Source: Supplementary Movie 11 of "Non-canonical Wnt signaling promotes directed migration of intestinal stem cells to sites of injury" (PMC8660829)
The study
The authors damage the adult female fly intestine by feeding bacteria or by laser, then film ISCs in whole intestines kept alive outside the body, with genes knocked down in chosen cell types.

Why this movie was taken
It tests Klarsicht (Klar), a nesprin, a protein that tethers the cytoskeleton to the nuclear envelope. Klar RNAi and a cytoplasmic fluorescent protein (described as GFP) were expressed in ISCs for four days. The fly was fed Ecc15, a bacterium that damages enterocytes, for 16 h before dissection. Single panel, posterior midgut, spinning disk confocal; grey signal is the cytoplasmic label. Coloured dots and lines are tracks added by the authors, following the edge of a protrusion or, in a cell without one, the most distal cell cortex; they are not fluorescence. Frames are 10 min apart, 16 frames, so about 2.5 h. Field 81 x 81 µm; no clock or scale bar is visible in the frames checked.

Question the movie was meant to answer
How do the shape and position of Klar-depleted ISCs behave over time in an infected intestine?

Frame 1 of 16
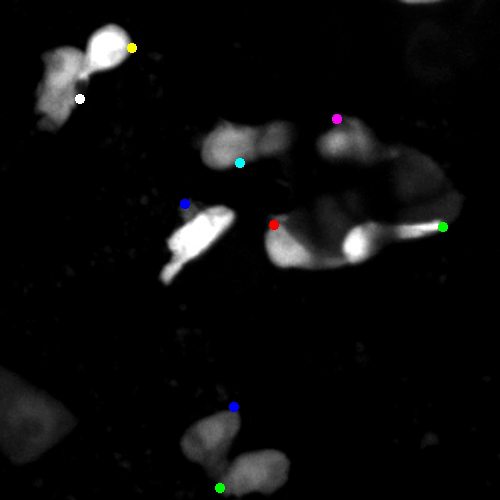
The posterior midgut is a single layer of large absorptive enterocytes, with small ISCs tucked at its base against the basement membrane and visceral muscle. ISCs normally divide occasionally and replace lost cells through enteroblasts. When Ecc15 damages enterocytes, stress and cytokine signals drive the ISCs to divide faster. The question here is whether they also change shape and move. In other migrating cells, nesprins such as Klar couple the nucleus to microtubule motors, so the bulky nucleus can follow an advancing front. Klar depletion tests whether ISCs need that link.

After 16 h of infection, the labelled cells sit singly or in close pairs among unlabelled, presumably mostly enterocyte, neighbours. Many are compact, with smooth, rounded cortex, but protrusions are not absent: one cell extends a straight process roughly 10 µm long, and a brightly labelled spindle-shaped cell has a short tail. Thin necks joining some pairs could be contacts between sisters or overlapping processes. A large, faint, angular cell is probably a differentiating daughter that inherited the label. Label intensity differs between cells, but it reports cytoplasmic protein, not how much Klar remains. Whether these processes are exploring or stationary, and whether cell bodies follow them, only later frames can show.

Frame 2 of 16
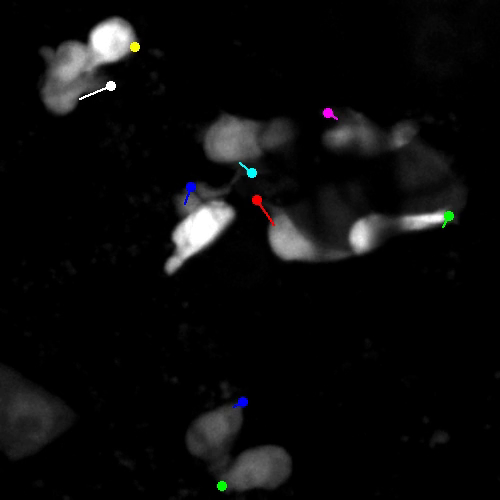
Several Klar-depleted ISCs are remodelling their edges within 10 min, while most cell bodies stay in place apart from an uneven tissue drift of about 0.5-1.7 µm, larger around the upper and central cells than around the isolated lower pair. One teardrop-shaped cell draws its rounded end into a point, with its tracked edge about 5 µm further out, and a cell in the upper cluster sends a faint process a similar distance. A thin, curved process also appears between the spindle-shaped cell's dim neighbour and the rounded cell above; which of them made it is unclear. Such rapid extension suggests local actin or microtubule growth, so losing Klar apparently does not stop the cortex from probing, if the knockdown is effective.

The long straight process seen earlier keeps its length, so not all protrusions are advancing. The elongated cell in the upper cluster now has two rounded lobes, perhaps overlapping cells or a contracted body; division cannot be inferred. Ten minutes is too short to tell whether bodies will follow these fronts.

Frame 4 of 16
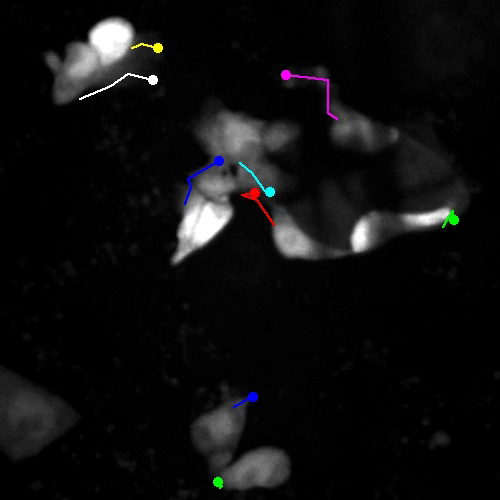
The Klar-depleted ISCs keep probing, and some now extend long processes without their bodies clearly following. One cell pushes a thin, beaded process out about 5 µm, then nearly 7 µm further along a sharply turned path, while its body shifts only about 1 µm, similar to the tissue drift. In the upper cluster a faint process lengthens by about 7 µm; its presumed body becomes tapered but barely advances.

The thin curved process becomes a broad, dim sheet that closes most of the gap between the spindle-shaped cell's neighbour and the cell above, leaving only small holes. That suggests local spreading, probably actin-driven, though overlapping cells hide whose membrane this is and whether they touch. The teardrop-shaped cell's front advances, then pulls back about 2 µm, so probing is reversible, while the long straight process remains static.

This fits fronts advancing without nuclei in tow, but the nuclei are unmarked and bodies may lag for longer than 20 min.

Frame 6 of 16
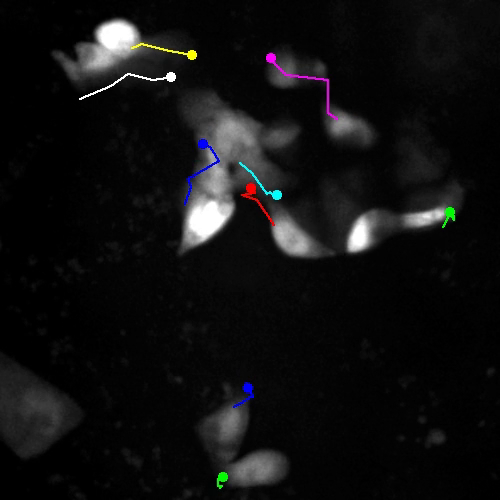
Klar-depleted ISCs are now doing more than extending thin processes: cytoplasm appears to be filling some fronts, although no whole body has clearly travelled. In the cell with the sharply turned process, the tip advances almost 4 µm and swells into a rounded lobe, while the remaining body shrinks and loses its rear extension. Contraction at the rear could push cytoplasm forward, but focus shift could contribute, and without a nuclear marker we cannot tell whether the nucleus has stayed behind.

In the upper cluster, one faint front gains about 5 µm, faster in the second 10 min, while the bright round body presumed to own it shifts only about 1 µm, close to tissue drift. Its neighbour's front slows after advancing about 2 µm, yet that cell's rear seems to draw in, weakening my earlier view that its body barely advances.

In the central cluster, a broad, faint lobe spreads toward the upper cluster, and the holes in the sheet reduce to one. The teardrop-shaped cell's front and the long straight process hold steady, so motility remains uneven.

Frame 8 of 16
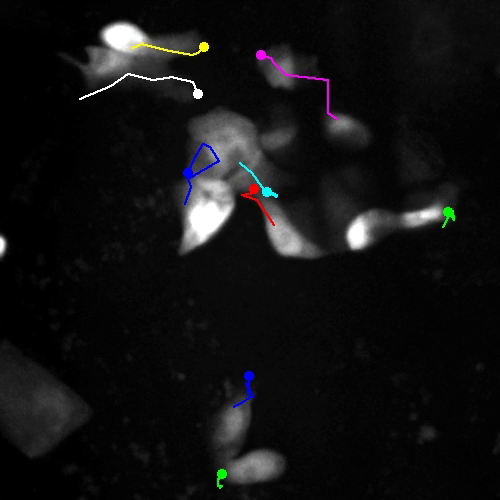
Retraction now dominates in the central cluster, while in the upper cluster fronts keep advancing and one body begins to follow. The front above the spindle-shaped cell pulls back about 5 µm at a steady pace, and its cell rounds up and brightens, probably as cytoplasm drains back into the body. A dark groove now separates it from the cell above, so the earlier closing of the gap was temporary spreading or overlap, not a lasting junction. The upper cell's broad lobe also withdraws, by roughly 3-4 µm, into a smooth dome.

In the upper cluster, the dim cell's front gains about 4 µm, then slows and turns toward this dome, without reaching it. Its rear draws in more than 3 µm, leaving a thin tail, whereas the local tissue drifts only about 1 µm, so this body probably does advance. Its bright neighbour's front advances about 2 µm, but that body keeps pace with the drift.

The teardrop-shaped cell's rear tail shortens by about 2 µm while its front holds, and cytoplasm extends toward that front. The sharply turned cell's front lobe persists, but its link to the rear body fades, through thinning or focus loss. Body advance is therefore uneven: most cells turn over their edges without travelling, as poor front-to-nucleus coupling would predict, but the dim upper cell is an exception.

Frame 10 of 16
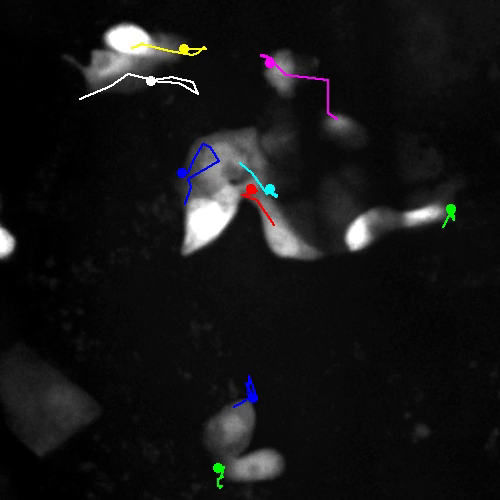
Retraction now spreads to the upper cluster, and its fronts return to their bodies. The dim cell's front loses about 8 µm over 20 min, the second step slightly faster, while its rear edge stays put, so the advance of this body has stopped. The bright neighbour's front holds for 10 min, then withdraws by more than 3 µm, and its body shifts only about 1 µm, close to tissue drift. In the isolated lower pair, the upper cell's front drops back about 3 µm in the first 10 min, and the cell broadens and rounds, partly perhaps through a focus change. The sharply turned cell's lobe slips back about 2 µm, partly with drift.

These protrusions probably lost actin or microtubule support, or adhesion, before the cell body was drawn fully forward. That fits poor front-to-nucleus coupling, though without marked nuclei or a control here it remains an inference. Retraction is not universal: the teardrop-shaped cell holds its front, and cytoplasm now fills the process from its body up to it.

In the central cluster, the upper cell's dome sinks about 3 µm while dim cytoplasm refills much of the groove below, leaving a rounded hole. The separation I described was therefore also temporary, whether through renewed spreading or overlap. The long straight process remains static.

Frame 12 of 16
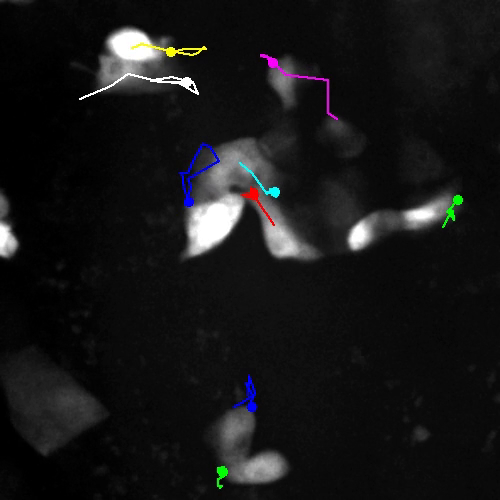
The Klar-depleted ISCs are cycling between extension and collapse, and one long-static process suddenly starts to fill. In the upper cluster, the cell that had just lost 8 µm of its front rebuilds almost 6 µm of it along nearly the same path, the first 10 min being faster. Its body and rear edge shift about 1.5-2 µm, little more than the tissue drift of 1-1.5 µm. Cytoskeletal polarity or adhesion sites probably persist through collapse and guide regrowth. Its bright neighbour keeps withdrawing, by about 2 µm, leaving a small faint bleb near the body.

The front above the spindle-shaped cell retracts steadily by nearly 5 µm, back to about where it began, and that cell's upper edge becomes broad and smooth. Between it and the cell above, the rounded hole flattens to a slit, so contact remains unresolved.

In the last 10 min, the long straight process pushes its tip out about 2 µm and widens from roughly 2.8 to 3.4 µm, while the label in its round body falls by about a fifth. Cytoplasm is probably flowing from body to process, perhaps squeezed by rear contraction, although a focus change or two overlapping cells could contribute.

Protrusive machinery therefore survives repeated retraction. In most cells body advance is still missing, but the straight process shows that cell contents may be able to shift forward.

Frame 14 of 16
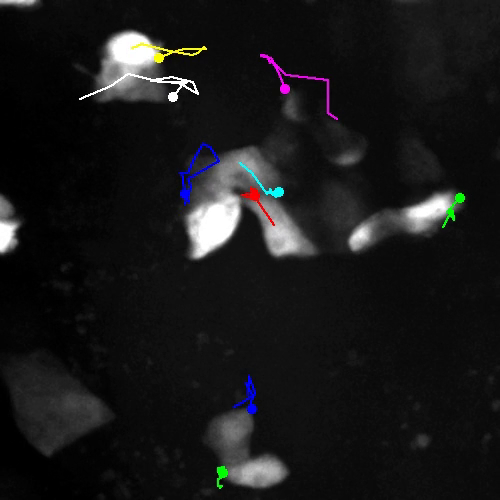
Retraction again dominates among the tracked fronts, and the front that regrew in the upper cluster also fails to pull its body along. It gives up about 1 µm, then nearly 3 µm in the second 10 min, while the body moves little more than the tissue drift. Its bright neighbour's front holds, then loses about 2 µm, absorbing the faint bleb. The sharply turned cell's lobe draws back in the same pattern, 1-2 µm then about 3 µm, shrinking and dimming as the presumed rear body brightens. Cytoplasm may be draining rearward, perhaps through actomyosin contraction, but the lobe loses far more signal than the rear gains, so part of it has probably left the focal plane.

The straight process does the opposite. Its tip barely moves, but it widens to about 4.5 µm and gains about half again as much label, while its round body loses about a quarter. The gain in one part and loss in the other suggest that cytoplasm keeps moving into the process, if both belong to one cell.

In the central cluster, the front above the spindle-shaped cell regains about 2 µm and then stalls, while that cell's tail blunts. The slit persists, and the teardrop-shaped cell's front barely moves.

Lobe filling therefore did not commit the sharply turned cell to move, whereas the straight process is still filling. Collapse fits fronts uncoupled from nuclei, but weak adhesion could do the same.

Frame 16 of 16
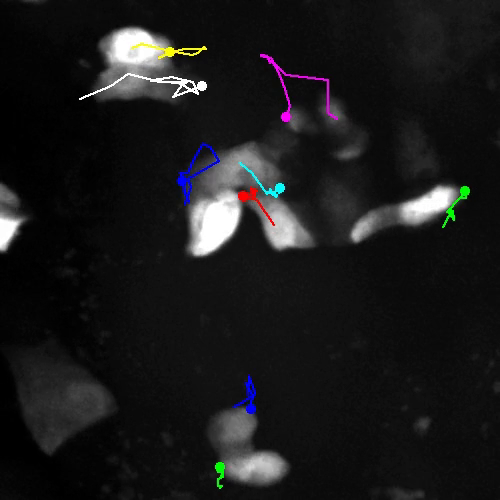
Most Klar-depleted ISCs finish with active fronts on bodies that barely travel. In the upper cluster, the front that had regrown and collapsed pushes out again, by about 1 µm and then about 4 µm, while its dim body stays put apart from drift; its bright neighbour's front regains about 2 µm. The tracked front above the spindle-shaped cell jumps about 3 µm, then slips back slightly.

The sharply turned cell keeps withdrawing, by about 3 µm then 2 µm, and a faint lobe appears on its presumed rear body. It may be redirecting cytoplasm into a new protrusion, although a focus change could reveal the same lobe.

The straight process stays swollen and gains about another fifth of label while its round body thins further, so the process now holds most of the labelled cytoplasm. Its nucleus may have gone with it or may not; the label cannot say.

Over about 2.5 h, protrusion therefore survives Klar knockdown, while sustained body movement is rare: the early advance of the dim upper cell and the filling of the straight process are the exceptions. The simplest explanation is that fronts grow on actin or microtubules yet usually cannot bring the nucleus forward. Marked nuclei and infected controls would be needed to exclude weak adhesion or inherently low motility.

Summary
In the Ecc15-damaged posterior midgut, the stem cells sit at the base of a layer of enterocytes. Klar-depleted ISCs start mostly compact (0 min) but protrude within 10 min. By 30 min they have thin processes and a broad sheet. By 70 min one cell's front lies about 16 µm from its start, bulging into a lobe while a presumed body stays behind. Fronts then collapse (about 90 min), partly regrow (110 min) and retract or advance again until 150 min, so the protrusive machinery remains active. Probably actin or microtubules drive extension and contraction drains cytoplasm back; in the same study's infected Arp3-knockdown movie the tracked edges barely move, which favours branched actin.

The tissue itself deforms: the left side of the field, including the large angular cell, shifts about 6 µm inward while the right edge shifts about 5 µm the other way. The bright upper cell's 4 µm is therefore all drift. The dim upper cell moves about 10 µm, of which roughly 5 µm exceeds drift, mostly by 70 min. From about 110 min the straight process fills while its round body thins. No division is evident.

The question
Klar-depleted ISCs change shape repeatedly, but most keep their bodies near where they began. The movie answers clearly for shape and partly for position. Frames 4 and 8 show extension; frames 10 to 16 show retraction and regrowth. The sharply turned cell is the best example: its front retreats about 11 µm between frames 8 and 16 toward a body that has hardly moved. In the same study's infected control with marked nuclei, tracked ISC nuclei move about 6-13 µm in 2.5 h, while two large-cell nuclei among them shift only 3-4 µm. This fits Klar helping nuclei follow fronts, as it does in nuclear migration in fly photoreceptors (PMC3573039). The dim upper cell and the filling of the straight process are possible exceptions, perhaps from incomplete knockdown. Unmarked nuclei, overlapping cells, uneven drift and comparison of single movies prevent firmly attributing poor travel to Klar loss.

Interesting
First, between frames 11 and 16 the label in the straight process rises about 2.5-fold and its width goes from about 3 to 4.5 µm, while its round body loses more than half. Cytoplasm, perhaps with the nucleus, may move into it by a Klar-independent route such as rear contraction; two overlapping cells or focus are possible. Confidence is moderate for the redistribution and low for the nucleus. A nuclear marker and myosin inhibition would test this.

Second, the teardrop-shaped cell keeps its front from frame 4 onward and fills its process with cytoplasm, yet a faint dim patch, probably the nucleus, stays in the body about 9 µm behind the front and moves only with the tissue (frames 4 to 13). That is what uncoupling would look like in a cell that does not retract. Confidence is low to moderate because the patch has little contrast. A nuclear marker would settle it.

Third, the dim upper cell draws in its rear, leaving a thin tail in frame 8, and later regrows its collapsed front along nearly the same path (frames 10 to 12). Rear release may allow body movement in some ISCs, or Klar levels may differ; polarity or matrix contacts may persist as a memory. Confidence is moderate for the movement and path, low for the mechanism. Klar staining after filming, and integrin and actin reporters through collapse, would separate these.

